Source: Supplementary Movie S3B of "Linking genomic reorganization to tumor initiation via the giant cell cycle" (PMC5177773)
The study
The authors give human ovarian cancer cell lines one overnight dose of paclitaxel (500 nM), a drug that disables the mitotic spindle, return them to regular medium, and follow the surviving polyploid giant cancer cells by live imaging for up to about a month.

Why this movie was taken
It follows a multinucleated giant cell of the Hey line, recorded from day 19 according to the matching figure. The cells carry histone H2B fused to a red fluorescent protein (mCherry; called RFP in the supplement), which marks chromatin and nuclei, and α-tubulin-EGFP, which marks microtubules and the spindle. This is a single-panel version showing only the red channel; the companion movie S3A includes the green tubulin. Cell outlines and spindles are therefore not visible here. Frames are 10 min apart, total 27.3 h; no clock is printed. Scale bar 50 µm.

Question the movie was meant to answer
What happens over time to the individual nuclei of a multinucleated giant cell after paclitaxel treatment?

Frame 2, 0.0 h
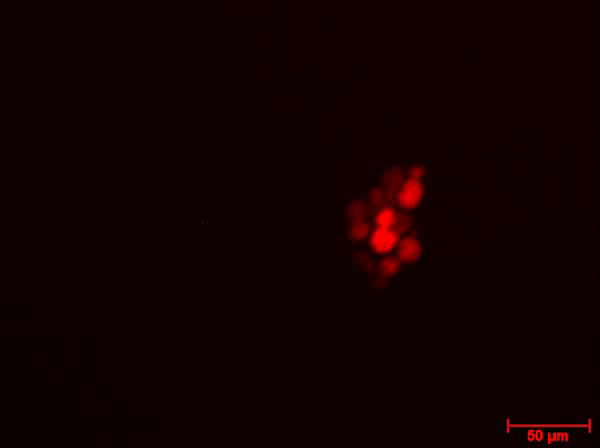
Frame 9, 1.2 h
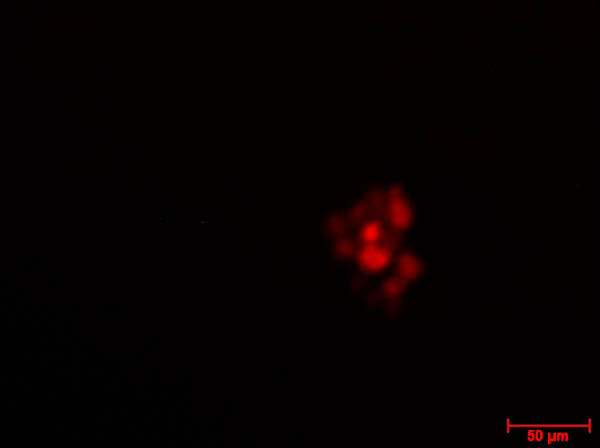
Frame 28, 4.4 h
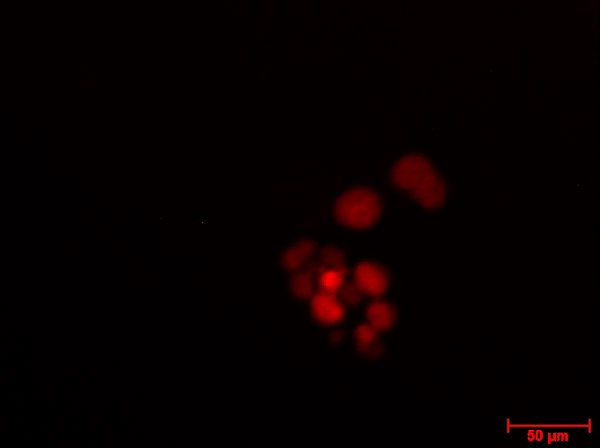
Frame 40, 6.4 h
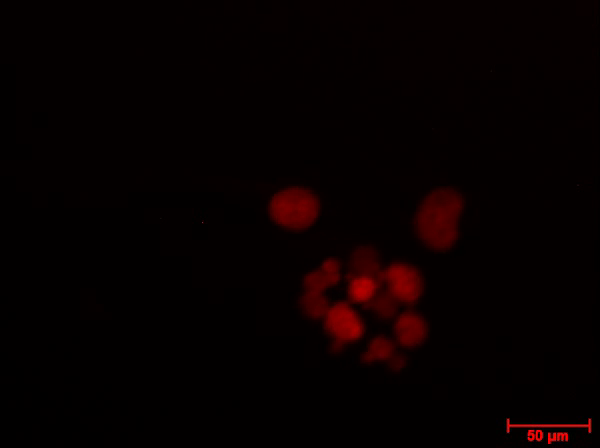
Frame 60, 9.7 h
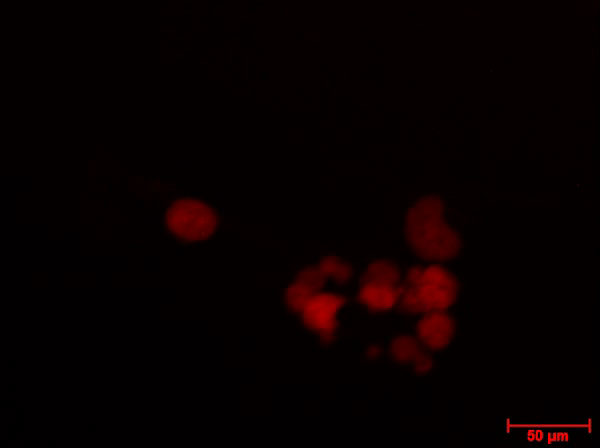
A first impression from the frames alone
Two very large daughter nuclei emerge from a place where no matching mother nucleus is visible. Frames: before mitosis the site shows only the edge nucleus with a small knob at its tip. The knob brightens by about 2.2 h and a bright bar lies there by 3.0 h. Two nuclei as large as any in the cluster are outside by 3.9-4.4 h, while the edge nucleus remains. Knowledge: mitotic cells round up, and live cells can sit on top of or inside other cells (entosis, emperipolesis). Inference: the mother may have been a low-tubulin cell above, beneath or engulfed by the giant cell, a bud already sealed off, or a nucleus entering mitosis alone in shared cytoplasm. These options carry very different meanings for how giant cells give rise to progeny.

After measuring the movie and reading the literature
"Budded" nuclei carry chromatin the cluster never had
In one event, two nuclei said to bud from a drug-induced giant cancer cell look instead like twin products of one ordinary division, and their DNA signal appears mostly within 20 minutes without being taken from the giant cell; where the dividing cell was hidden is not known.

No available test can show where the dividing cell was: there is no z-stack, membrane marker or earlier frame. What follows concerns one event in one giant cell.

After paclitaxel, surviving ovarian cancer cells become polyploid giants, and the paper argues that these bud off nuclei that become dividing daughters. The first reader noticed two very large nuclei leaving the cluster from a place where no matching mother was visible.

That is confirmed. In the green channel the nuclei separate across spindle-like striations and flank a midbody-like dot (clear by measurement in 2 of 4 testable frames). They carry equal histone signal, 144k and 142k, for hours. They are best read as sisters of one bipolar mitosis. The paper describes sequential budding, and its figure skips the interval of division.

The chromatin balance is stronger. Total red signal is about 550k for over two hours, about 630k in frames 16-20, then 839k and 909k. The daughters hold 285k, while the remaining cluster is not depleted at any of four thresholds and the edge nucleus still holds 122k. Histone cannot be made that fast. Reference nuclei stay steady, 3 of 3 control mitoses conserve signal within 5-15%, and simulated clipping fails to reproduce frames 16-20.

So most of the mother's chromatin was not being recorded. That weighs against a nucleus dividing in shared cytoplasm, a sealed bud or an engulfed cell, all of which would lie in the imaged plane. It favours a separate cell out of view. Freed daughters show only 0.8-6.6 counts of tubulin-GFP above local background against 21-26 beside the giant's nuclei, with thickness a confound.

Several results go against this. No cell is seen arriving, and mild defocus does not lose signal, so the cell must have been far from focus or the display must cut diffuse light. About 80k appears earlier, in frames 16-20, and about 70k of the whole rise is not in the daughters. During mitosis the outer green patch is as bright as the giant's body. A first GFP comparison showed no difference, through a faulty mask.

Repeats are weak. In S5A the giant nucleus shows no net loss, but the bud is near the method's error, although low-tubulin neighbours do cross that giant cell. S6B was undecidable.

The lesson is cautionary: this example does not support nuclear budding, and it says nothing about the paper's other or confocal examples.

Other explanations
1. Nucleus of the giant cell dividing alone in shared cytoplasm. ~15%. For: bar lies within the giant outline at the edge nucleus in frames 16-20; spindle-stage GFP as bright as the giant. Against: its light should be in the total beforehand; daughters carry little GFP.

2. Engulfed live cell, or sealed bud, dividing and leaving. ~13%. For: entotic cells can divide inside or escape, and taxanes raise entosis in adherent culture (PMC9102690). Against: an in-plane nucleus would have been counted; no GFP-poor hole beyond those of counted nuclei. mCherry is not readily acid-quenched (established knowledge).

3. Display clipping, black level or nonlinear scaling hiding an in-plane mother. ~14%. For: frames 16-20 partly clipped, floor near 0-2. Against: simulation misses by 2.5-3 fold; frame 9 unclipped.

4. Exposure, focus or splice change at f20-21. ~2%: reference nuclei steady.

5. Neighbour crawling in from the side. ~1%: field empty.

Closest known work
Nearest: PMC5177773 (opened), the same event read as budding. New here: sisterhood and the chromatin balance, for this one event.

PMC8334289 (passages): giant-cell progeny may come from budding or cell division; single-cell cloning excludes colonies formed by aggregates of many cells. No chromatin balance seen.

PMC9102690 (passages): entosis review; inner cells can divide inside (9% and 0.8%) or be released (12-18%). Similar look; here in-plane signal argues against it.

PMC11394378 (passages): amitosis review; no such critique found with my terms.

PMC9957731 (abstract only): membrane, nuclear and spindle tracking in giant cells, the kind of imaging needed.

Seven searches (27-32, 39), open-access titles and abstracts only, found no re-analysis of these movies.

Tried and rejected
Exposure, focus or splice change: reference nuclei and outline steady. Saturation: simulated, does not fit. Edge nucleus plus knob as mother: edge keeps 122k. Lateral arrival: field empty. Red haze rings: rise slightly in frames 18-22 (6-10 px ring 1.4-1.7 to 2.2-3.2) but follow codec background, so not used; could be faint out-of-focus light. Total green jump: 247k to 277k, inside noise. Daughters against thin giant parts: no difference, but mask invalid; replaced by local-background test. S6B balance: clipping. S5A as a firm repeat: withdrawn, effect near method error.

